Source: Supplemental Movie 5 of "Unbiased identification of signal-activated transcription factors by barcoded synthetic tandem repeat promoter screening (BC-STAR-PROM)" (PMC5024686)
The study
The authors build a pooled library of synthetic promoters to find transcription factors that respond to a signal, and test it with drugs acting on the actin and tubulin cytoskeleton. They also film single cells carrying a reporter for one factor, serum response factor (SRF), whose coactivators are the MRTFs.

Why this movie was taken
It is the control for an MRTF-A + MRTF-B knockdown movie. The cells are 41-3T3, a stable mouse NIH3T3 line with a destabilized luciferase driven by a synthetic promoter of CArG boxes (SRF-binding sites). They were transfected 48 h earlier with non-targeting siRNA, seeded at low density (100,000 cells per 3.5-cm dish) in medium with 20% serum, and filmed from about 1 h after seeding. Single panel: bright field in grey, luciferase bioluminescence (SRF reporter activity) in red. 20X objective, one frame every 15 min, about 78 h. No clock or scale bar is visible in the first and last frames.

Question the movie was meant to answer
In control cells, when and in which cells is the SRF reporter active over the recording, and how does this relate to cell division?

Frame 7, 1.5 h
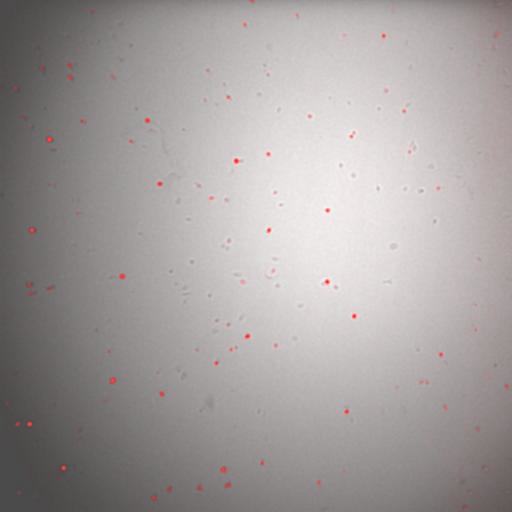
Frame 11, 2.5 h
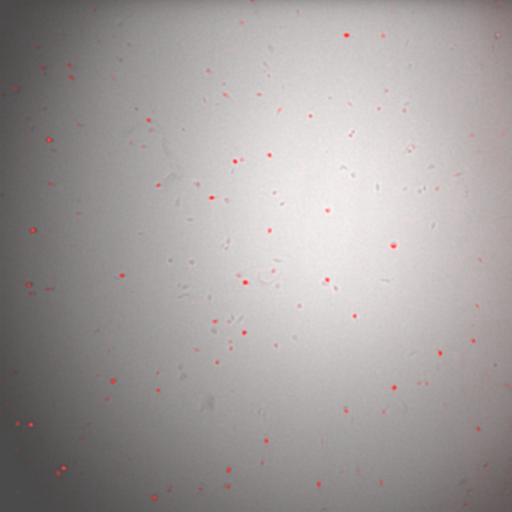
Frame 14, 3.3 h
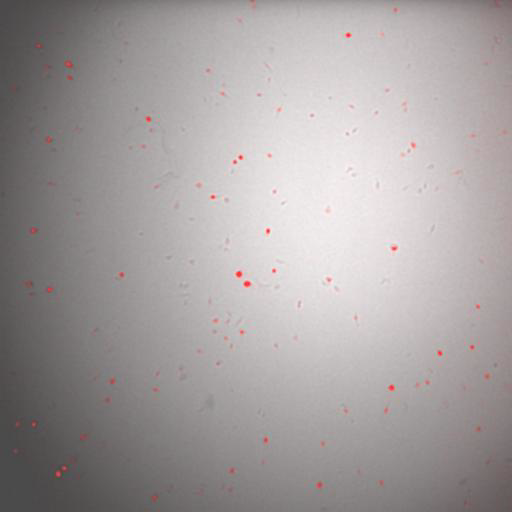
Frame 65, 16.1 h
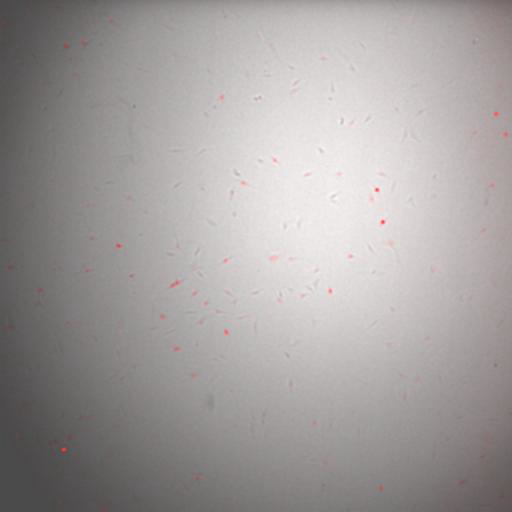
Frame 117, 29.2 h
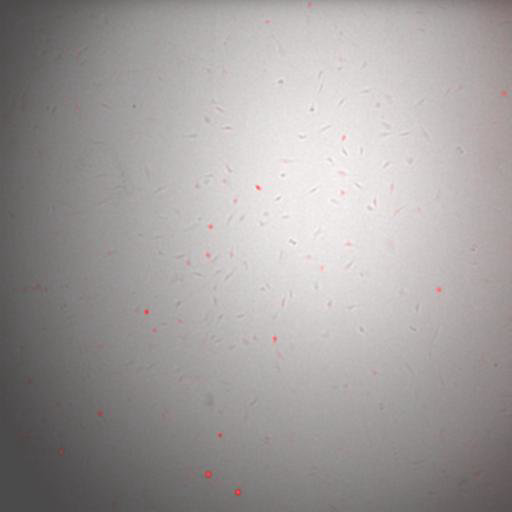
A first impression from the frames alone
Non-mitotic contraction accompanies, and once precedes, SRF activation. After most fibroblasts have spread and dimmed, the strongest new signals sit mainly in compact cells. The earlier notes describe a spread cell that contracts and lights near 24 h without dividing, and another in which rounding came about an hour before light. Mitotic round cells are mostly dark, so a round shape does not by itself create the signal. Rho-driven contraction could free MRTFs and cause both changes, although SRF activity is more often associated with spread, tensed cells. The association is seen in the frames; the order rests on few cells, and the mechanism is inference.

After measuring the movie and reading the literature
Contraction before glow not established in these fibroblasts
Glowing cells look contracted partly because the red signal hides their outline, and 6 of 14 glows inspected by eye (2 of 6 picked at random) follow the cell's own division by about 3.5 to 6 hours, a pulse the authors already report, so contraction switching on SRF is not shown.

Control fibroblasts light up in a broad wave after plating, then in isolated pulses. The first reader saw that later pulses sit in compact cells and proposed that contraction outside mitosis activates SRF.

The decisive tests cannot be run: there is no constitutive reporter in these cells, no force or ROCK data, and no outline at peak light. Several of my own tests also cut against a simple answer.

The pulses are real. After the early wave falls, separate spots appear whose integrated light about doubles from detection to peak.

The shape is less secure. Red is painted opaquely over the bright-field image in 4 of 4 movies measured, so the outline vanishes as the cell brightens. Brighter spots do have smaller light footprints, unlike the constant promoter in larger U2OS cells, so some true compactness may remain.

Does shrinkage come first? With faint red allowed, outlines shrink against controls (52 pulses v 413 cells), and still do at red <12 (n=38). In truly unlit frames there is no difference (n=25, p=0.93). Synthetic red does not reproduce the shrinkage, so I cannot blame the overlay for all of it. The measure detects mitotic rounding in this movie (189 events). Movie 3 shows no contraction, but its area control failed. Re-enlargement after the pulse is likewise significant only with faint red allowed.

Cell histories explain the main named examples. By eye, 6 of 14 inspected pulses follow a division by about 3.5-6 h. They include the pulse at 15 h (division about 4 h earlier) and a cell that is round before lighting because it is a fresh daughter. In another daughter, the "contraction" is two touching cells parting. Two more are probably sisters lighting 4-5 h after one division. This is the paper's pulse: its main peak is 5-7 h after cytokinesis, and Fig. 4A and S7F show it.

But the account is incomplete. Among six pulses picked at random, only two clearly follow division. Four of 14 show no division in view, including the cell lighting near 24 h and two repeat pulses of already lit cells; four are unresolved. An untracked search finds no excess of divisions near pulses. I therefore do not claim that most pulses are post-mitotic.

Published work opened here ties MRTF to spreading and actin polymerisation, and its loss to rounder, weaker cells. That neither proves nor excludes a contraction trigger. What is seen is an SRF pulse, often in small cells; what is untested is whether retraction causes any of it.

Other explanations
1. Rho/myosin contraction frees MRTF outside mitosis (about 10%). For: near-onset shrinkage in movie 5. Against: null red-free, no darkening, no clear repeat. Untested mechanism; luciferase lag plus the authors' two-frame minimum filter would put any simultaneous shape change ahead of light.
2. Real compactness with the pulse, but as a consequence or a shared cell-cycle state (about 25%). For: footprint-brightness relation and smaller outlines at faint red. Against: not significant when red-free, before or after.
3. Constant light squeezed into less area: rejected as sole cause, integrated light doubles.
4. Dying cells: not tested with a dye; several lit cells re-elongate and one appears to divide later.
5. Late or repeat pulses not tied to a recent division: likely for frames 66, 68 and 96; the paper plots a minority peak near 13 h.
6. Touching cells parting, read as contraction: one cell, frames 95-99.

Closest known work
PMC5024686 (source, opened): same pulse and movies; it is timed to cytokinesis, and shape is pictured but not analysed. PMC12813672 (opened, passages): MRTF-null fibroblasts are smaller in area, more spherical and less contractile; concerns loss of MRTF, with no pulse timing in the passages read. PMC6438519 (opened, passages): actin polymerisation under moderate strain sends MRTF-A to the nucleus within minutes, depolymerisation sends it out; imposed stretch, not spontaneous contraction. PMC5309899 and PMC5179500 were seen only as search results. What is left as new: only an unproven link between non-mitotic retraction and some pulses.

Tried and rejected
Additive overlay (rejected). Constant-light redistribution as sole cause (rejected). Population shrinkage: positive with faint red allowed, null at red <8. Synthetic red blend: does not reproduce the shrinkage. Untracked division proximity: null at 17-28 frames, depleted at 1-8 frames (0 v 5.8%). Matched forward control for re-enlargement: positive only at red <20. Random-pulse histories: 2 of 6 post-division, so an earlier draft's "mostly daughters" was withdrawn. Controls were chosen for darkness at the anchor frame, which may bias them. P values are uncorrected for multiple tests.

